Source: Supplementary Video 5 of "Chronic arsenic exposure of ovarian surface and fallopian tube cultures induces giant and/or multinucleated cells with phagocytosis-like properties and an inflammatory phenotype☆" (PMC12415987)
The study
The authors expose matched human ovarian surface (OCE1) and fallopian tube (FNE1) cultures from one donor, immortalised with a GFP-hTERT vector, to a low dose of arsenic for weeks and examine the effects on the cells.

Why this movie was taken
It is the arsenic-treated FNE1 recording, with a vehicle-treated FNE1 movie as its counterpart. Cells are in 1 µM sodium arsenite, between weeks 3 and 4 of exposure. Green is presumably GFP from the immortalisation vector; red is Cytotox Red, a dye taken up by cells with compromised membranes. Single panel, Incucyte ZOOM, 10x, one image every 30 min; field 1.70 x 1.27 mm, scale bar 300 µm. The printed clock runs from day 7, 0:30 to day 11, 21:30; the legend equates day 7 with 3.5 weeks of exposure. A white circle, drawn by the authors, marks a region of interest. In these experiments medium was changed about every three days.

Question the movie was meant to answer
How do individual FNE1 cells look and behave over several days of continued arsenic exposure?

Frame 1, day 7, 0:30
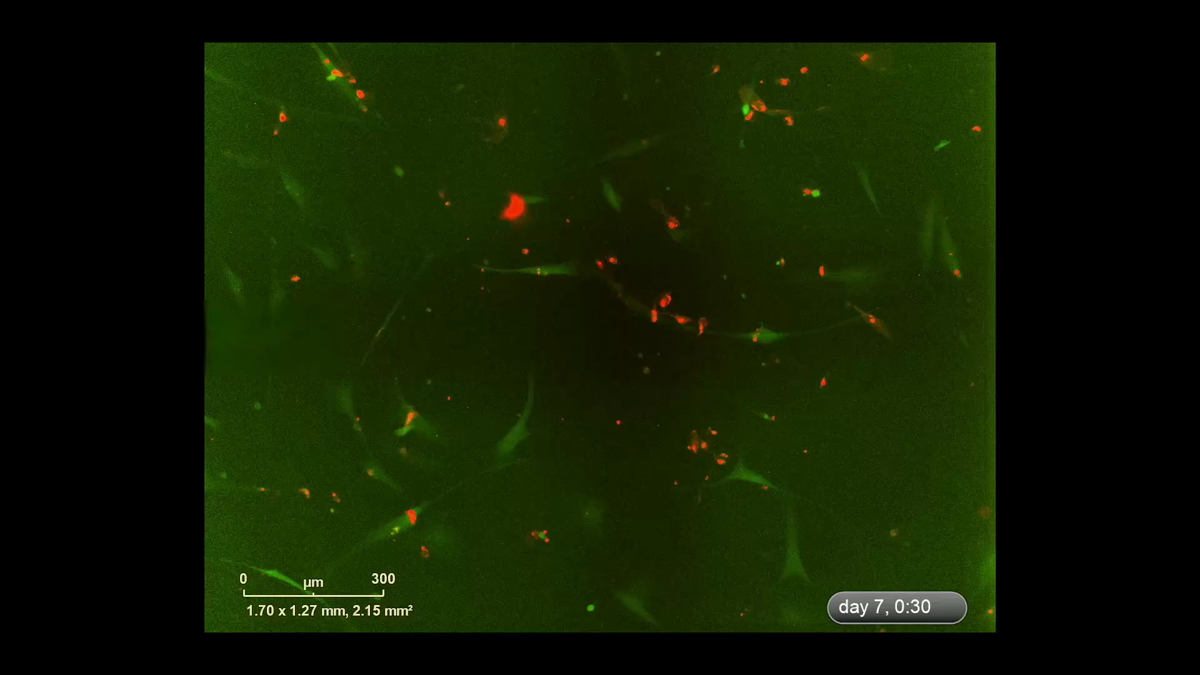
These are fallopian tube epithelial cells, the lining from which many high-grade serous ovarian cancers are thought to arise. FNE1 cells carry hTERT, which maintains telomeres but does not protect against stress-induced arrest or death. In a healthy culture, such cells usually spread, divide and join into a sheet. Arsenite binds protein thiols and raises oxidative stress; at 1 µM for weeks it can act as a chronic stress that cells survive, adapt to or succumb to. The movie asks which of these individual cells do. GFP, presumably from the hTERT vector, shows cell bodies, while Cytotox Red enters and stains nucleic acids once the plasma membrane fails.

At about 3.5 weeks the culture is sparse, and the surviving cells lie mostly alone, stretched into spindles or drawn into a few long processes, some spanning 200 µm or more. Such shapes could reflect low density, a mesenchymal-like shift or stress; one frame cannot separate these. Death has already occurred: Cytotox-positive bodies, mostly much smaller than a spread cell, are scattered about, probably shrunken corpses and fragments. Many sit on or against GFP-positive cells, as along the thin strand at mid-field. They may be stuck to survivors, engulfed by them, or mark damage within them; whether they travel with their hosts should help decide.

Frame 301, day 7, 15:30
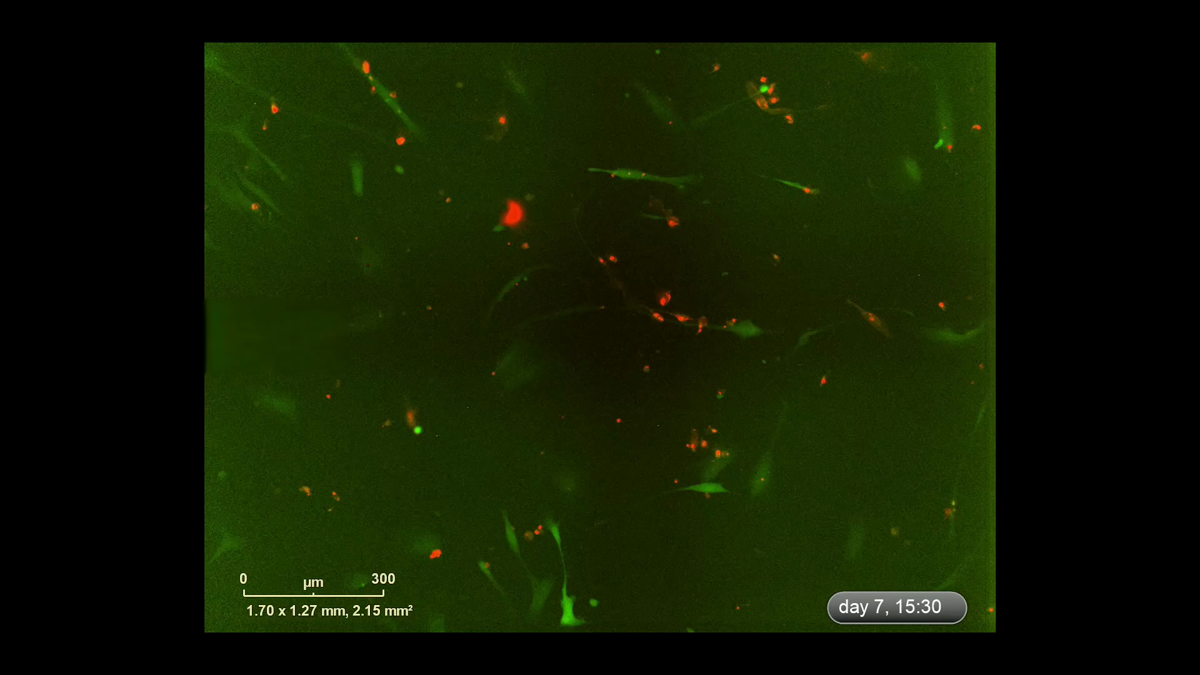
Over these 15 hours the surviving FNE1 cells are actively migrating, so these long shapes belong to motile cells. One cell moves from beside the debris-studded strand at mid-field, turns and re-extends well above it. Another pulls in its long process, branches beside a neighbour and moves down toward the lower edge. Such repeated repolarisation needs working actin, adhesions and ATP, so long arsenic exposure has not stopped these cells.

Corpses behave in two ways. One spindle cell carries a large Cytotox-positive body and smaller specks about 300 µm in 7.5 h before leaving the field. Its cargo is thus attached or engulfed, which argues against a failing nucleus in the host. The bodies along the strand barely move, as expected of material stuck to an anchored cell or the dish.

Near the lower left, a GFP-positive cell or fragment rounds up by 10:30 and stays round, Cytotox-negative. That is long for mitosis; it is probably dying with its membrane intact.

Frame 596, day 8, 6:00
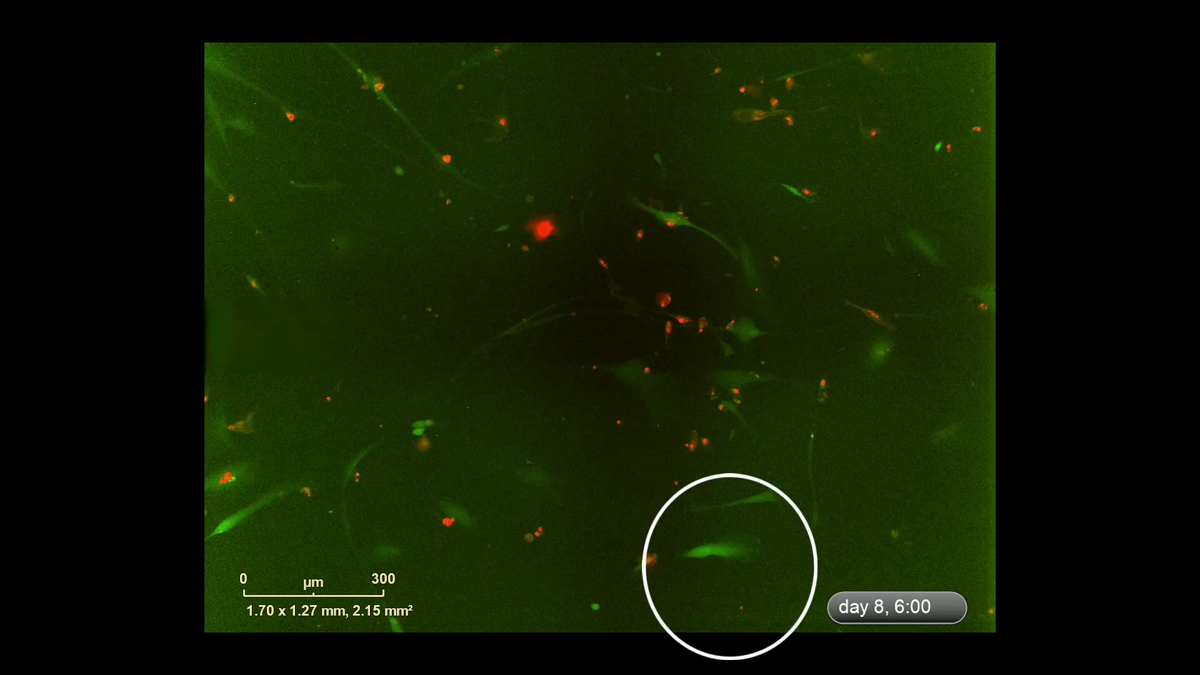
The circled FNE1 cell, which came up from the lower edge and lay beside the branched cell, now crawls about 330 µm in 14.5 h, roughly 23 µm/h. Its outline covers about 5,000 µm², several times the typical vehicle-treated cell, as polyploid or senescent cells can be, though nothing here reports ploidy. It broadens into a compact body with a wide, thin margin ahead, fitting actin-driven protrusion with myosin-driven rear contraction. Its long rear process does not come in whole: by 22:00 a GFP-positive piece has separated and stays behind on a thin strand, probably torn off at a strong adhesion. A Cytotox-positive body becomes visible beside that piece from 0:30, brightens until 2:30 and is drawn about 140 µm after the cell by 6:00. No GFP-positive cell disappears there, so debris settling on the strand fits better than a new death.

Specks right of centre move about 140 µm with a GFP-positive cell while corpses beside them stay put, favouring attached or engulfed debris.

At lower left, a thin spindle slides past the rounded body around 5:00-6:00. The body itself stays compact, which favours slow dying over mitosis.

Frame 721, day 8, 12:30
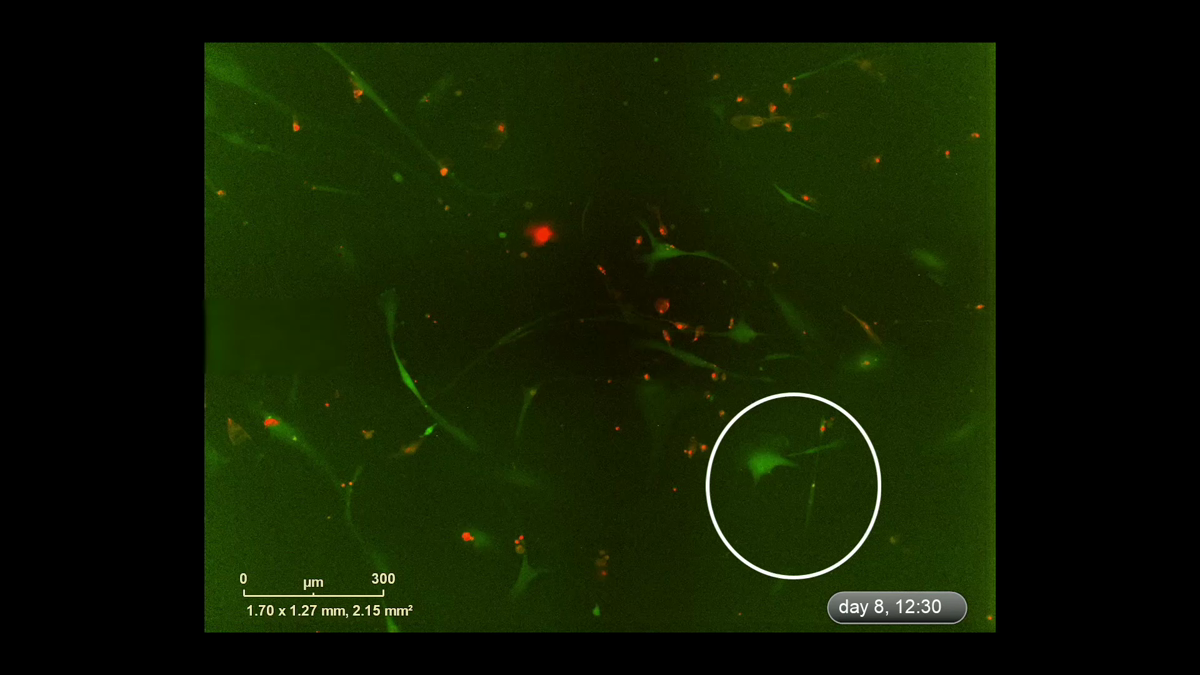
The circled FNE1 cell keeps a functional motility machinery: it covers about 215 µm in 6.5 h (roughly 33 µm/h), a little faster than before. Its thin lamella fans out ahead by 8:00-9:00 while a narrow tail still anchors the rear. The tail is gone by 10:30, and the body then reaches a neighbouring spindle cell. By 12:30 it is compact, with a faint margin facing away from that contact, possibly contact inhibition of locomotion. It remains undivided, and no Cytotox signal fills it.

The GFP-positive piece torn from its tail rounds up on the Cytotox-positive body beside it and loses most of its GFP between 10:30 and 11:00. That is what a leaking membrane would do, although the neighbouring corpse hides whether the piece itself took up dye.

At lower left, the thin spindle passes on and leaves the field of the rounded body, which persists beside its Cytotox-positive corpse. A bright spindle that travels nearly 500 µm (about 70 µm/h) then sweeps past and touches it. Another cell carries its Cytotox-positive cargo about 150 µm, so debris-laden survivors still migrate.

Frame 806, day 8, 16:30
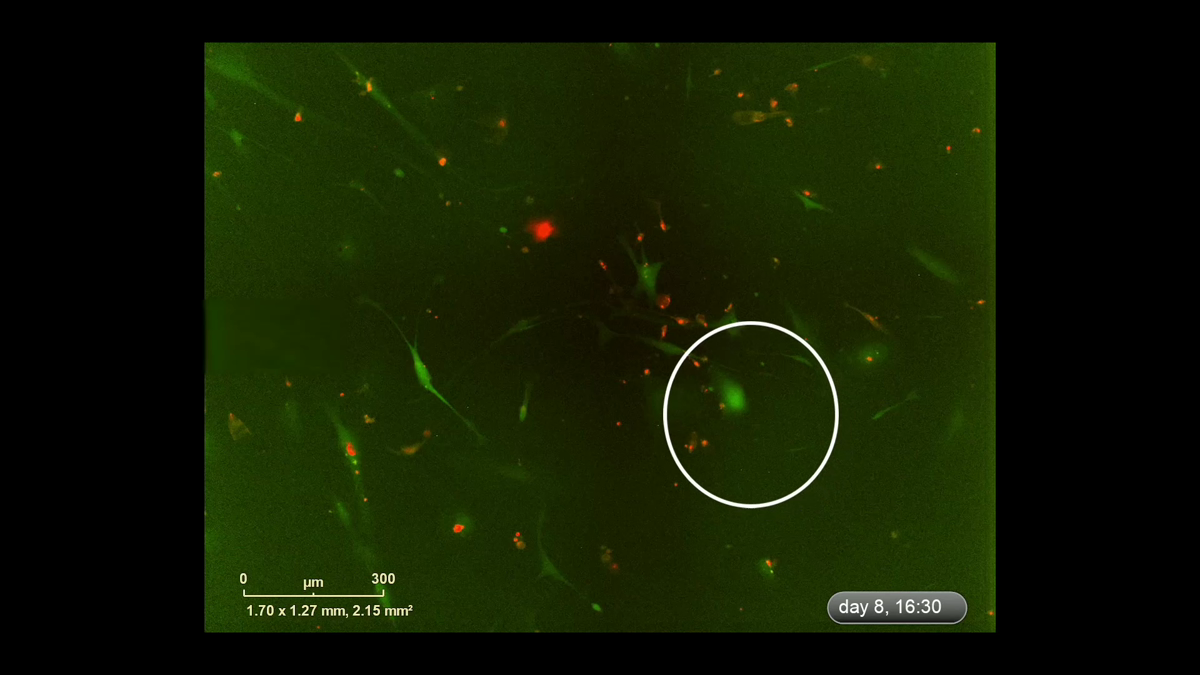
The circled FNE1 cell repolarises after its encounter and crawls away, probably through new actin-driven protrusion on its free side. It bends into a crescent by 13:00, elongates at 13:30 with a thin margin leading away from the contact, then becomes compact beside stationary Cytotox-positive debris. Its net travel is about 155 µm in 4 h (roughly 40 µm/h). The neighbouring spindle departs in a different direction, which strengthens the contact-inhibition reading, though chance turning remains possible.

At lower left, the long-rounded body finally dies. Its GFP, bright at 12:30, is almost gone by 13:00, and a Cytotox-positive body of similar size appears at the same place by 13:30-14:00. Escape of soluble protein followed by dye entry is what rupture of the plasma membrane would give, so this small cell or fragment probably stayed intact for over a day before failing.

The thin, debris-bearing cell near the circle shows front and rear working in sequence: its far end broadens first, then between 14:30 and 16:00 its long rear process collapses, bringing the Cytotox-positive body down about 260 µm. Adhesion release and recoil under stored tension would explain that speed, and the cargo follows the retracting cell.

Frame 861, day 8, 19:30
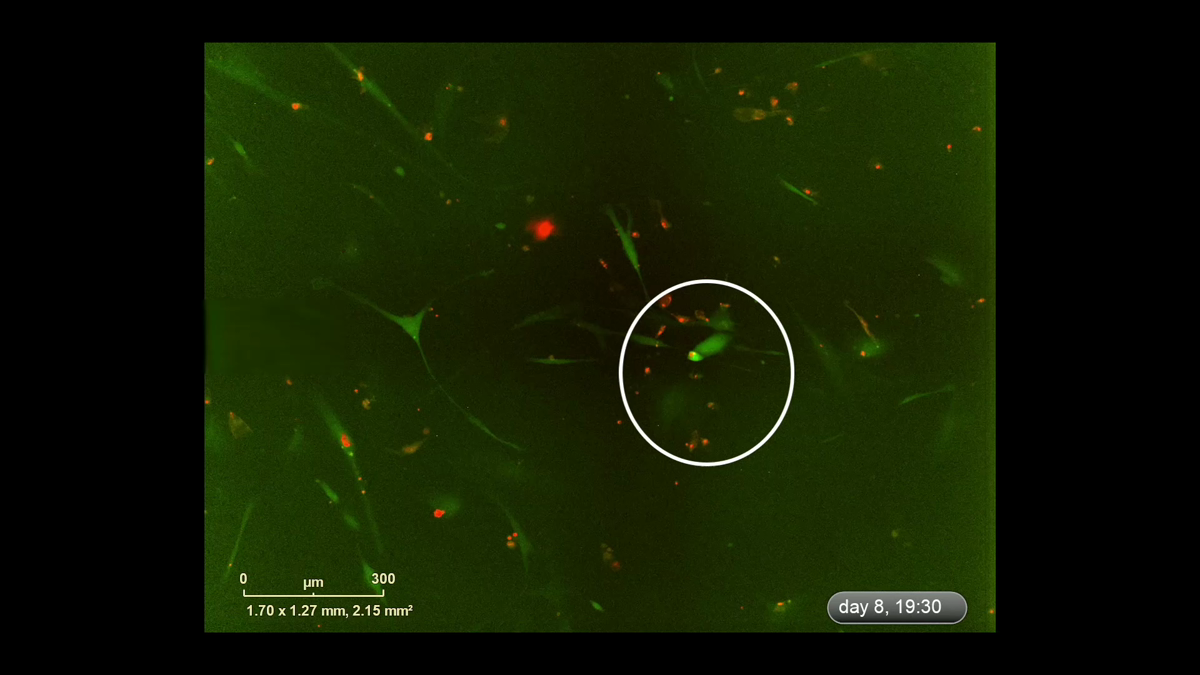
The circled FNE1 cell crawls up to a Cytotox-positive body, contacts it by about 17:30-18:00 and then reverses polarity, travelling roughly 120 µm overall. At 18:00-18:30 the body sits as a dark gap in the cell's GFP at its advancing end; by 19:30 GFP is bright across it. Cytoplasm closing around or over the body would do this, as in early engulfment, although a thick cell edge lying across it at this resolution could look the same. A dim, thin extension meanwhile spreads from the opposite side, leaving the corpse-bearing end as a compact knob, probably a thick, retracting rear. Because the Cytotox signal predates contact, it marks acquired material, not failure of this cell's membrane. Many normal human cell lines that are not professional phagocytes can take up dead cells [PMC6695441].

Elsewhere, the long spindle left of mid-field advances its cell body about 100 µm up its process and becomes three-armed, while the trailing process stays extended. The branched cell above the circle narrows into a spindle. Arsenic-exposed survivors thus keep remodelling their cytoskeleton, without evident division among them.

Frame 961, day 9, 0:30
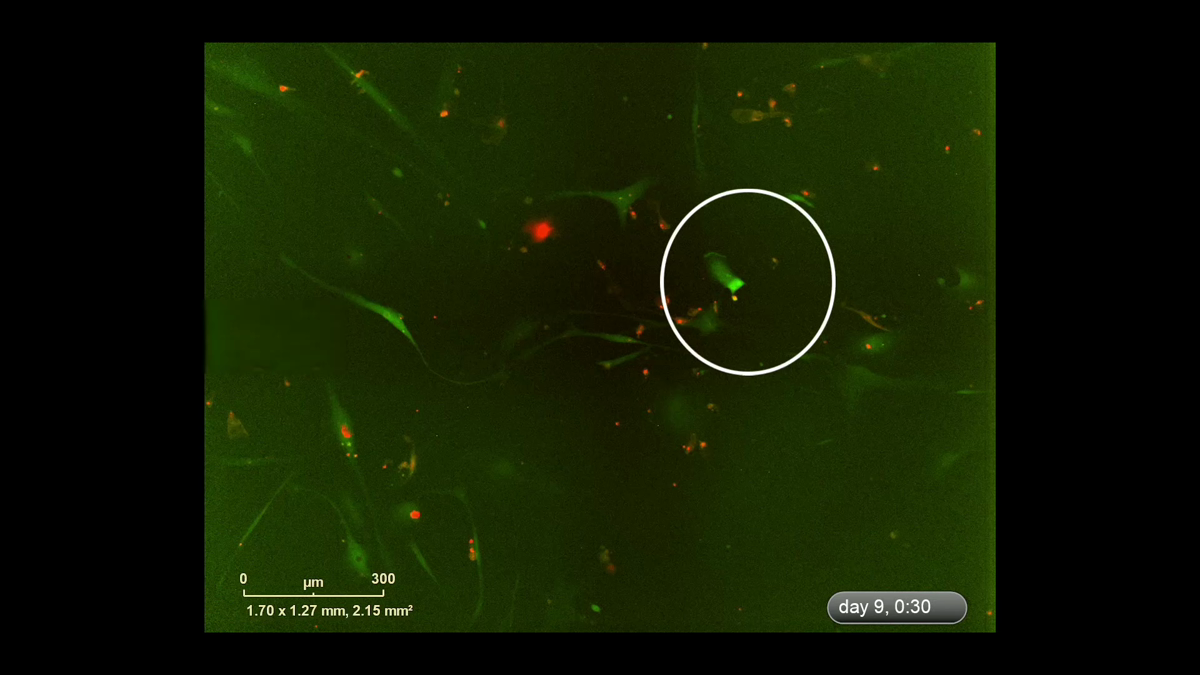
The circled FNE1 cell is towing the corpse it touched, so it has captured it. After rounding briefly, it backs away. By 22:00 it has spread a broad lamella at a new angle and is joined to the Cytotox-positive body only by a thin strand. The body creeps along behind, then jumps roughly 90 µm between 22:30 and 23:30 as the strand shortens, ending just behind the cell's compact, bright rear, about 150 µm from its start. The strand is probably a tail or retraction fibre, pulled in by rear contraction. Even while it hangs outside the cell body, the corpse now carries about twice the GFP signal it had before contact. It is therefore probably coated or enclosed by host cytoplasm at the end of the strand, rather than merely stuck to the surface; complete uptake is not shown. No Cytotox signal spreads into the cell, which covers about 155 µm in 5 h.

The spindle above it makes a similar switch: its long trailing process withdraws by 23:30 while arms grow in other directions. The three-armed cell at left returns to a spindle, its long process sweeping sideways. These cells are still polarising and contracting, and the tracked ones show no division.

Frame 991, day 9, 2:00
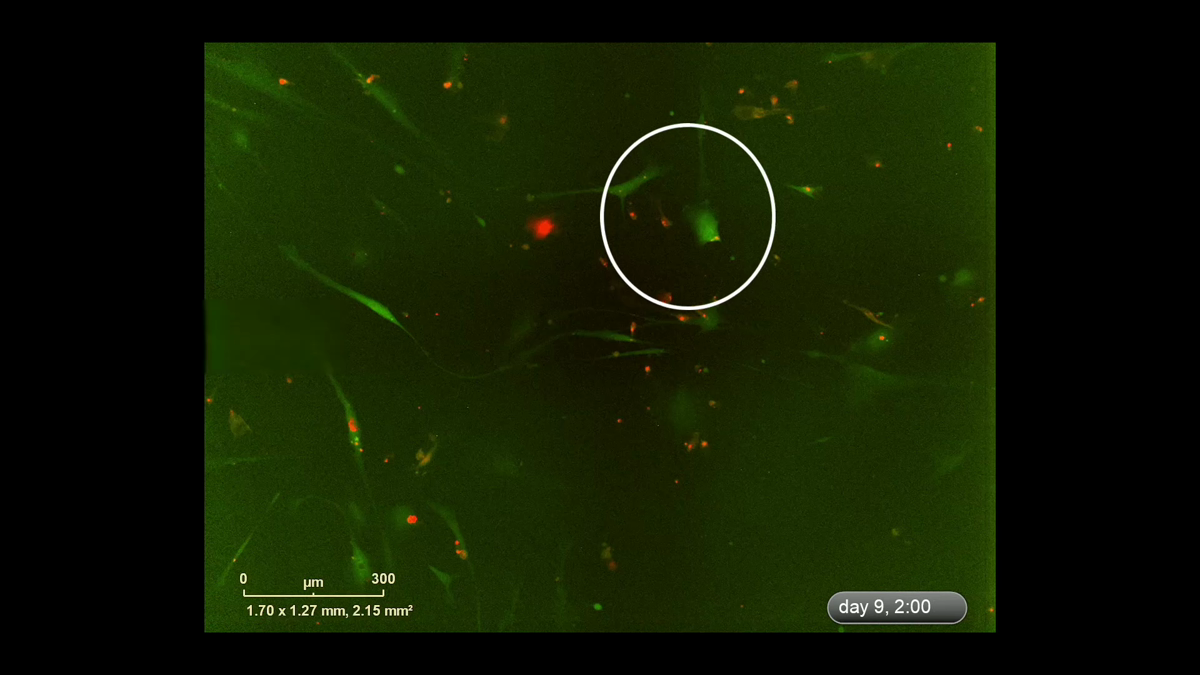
The circled FNE1 cell has entered a fast, directionally persistent run, with its front and rear advancing together. It keeps a broad lamella ahead and travels about 120 µm in 1.5 h (roughly 80 µm/h), faster than its average in any earlier interval. Its compact, bright rear loses intensity by 1:00 as the body flattens and evens out, probably because cytoplasm piled up behind moves forward once rear adhesions release.

The captured corpse follows, covering about 130 µm, slightly more than its carrier. It closes the remaining gap by 1:00 and then stays within the cell's trailing margin, which strengthens the towing reading. The strand has evidently brought it in to the cell body; whether a membrane encloses it cannot be told. Cytotox signal does not spread through the cell, so its membrane remains intact.

The branched neighbour above extends an arm forward and becomes more elongated. A small cell farther along comes to overlap a Cytotox-positive body that was already beside it, so this is probably another contact with debris rather than a new death.

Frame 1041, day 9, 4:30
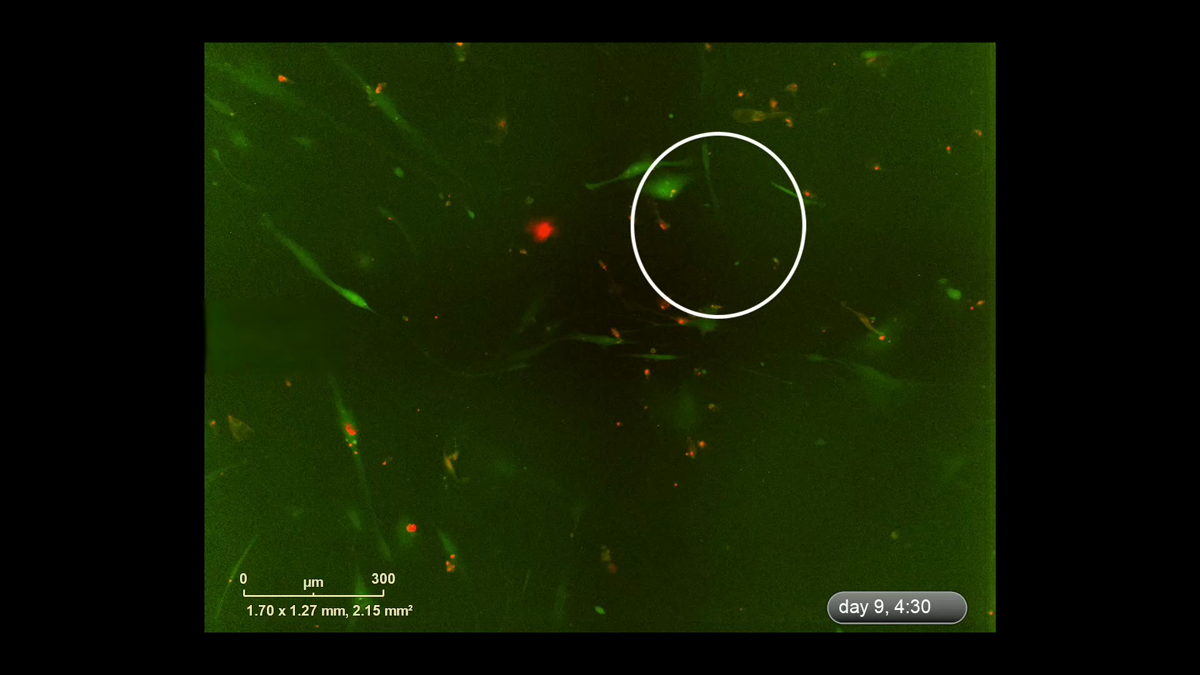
The circled FNE1 cell slows as it reaches the branched neighbour above: it covers about 125 µm in 2.5 h (roughly 50 µm/h), fastest before 3:00. It first narrows to a bright, pointed rear behind a fanned lamella; from 3:30 the rear pulls in and the body broadens against the neighbour. Retracting the rear onto a slowing front, probably by myosin contraction, would produce this shape.

The captured corpse, now resolved as two spots, moves from the trailing margin to lie over the cell body by 4:00. It may be riding on top or lie inside; movement together with the body's broadening favours close association but cannot decide between them. The host remains GFP-positive without spreading Cytotox signal.

The neighbour keeps its long rear process until 3:30, then withdraws about 125 µm of it within an hour, again suggesting adhesion release and recoil. Contact may have triggered this, but the timing alone cannot show it.

The small cell farther along slims into a spindle while its Cytotox-positive body barely moves, so that contact brings no clear capture or death.

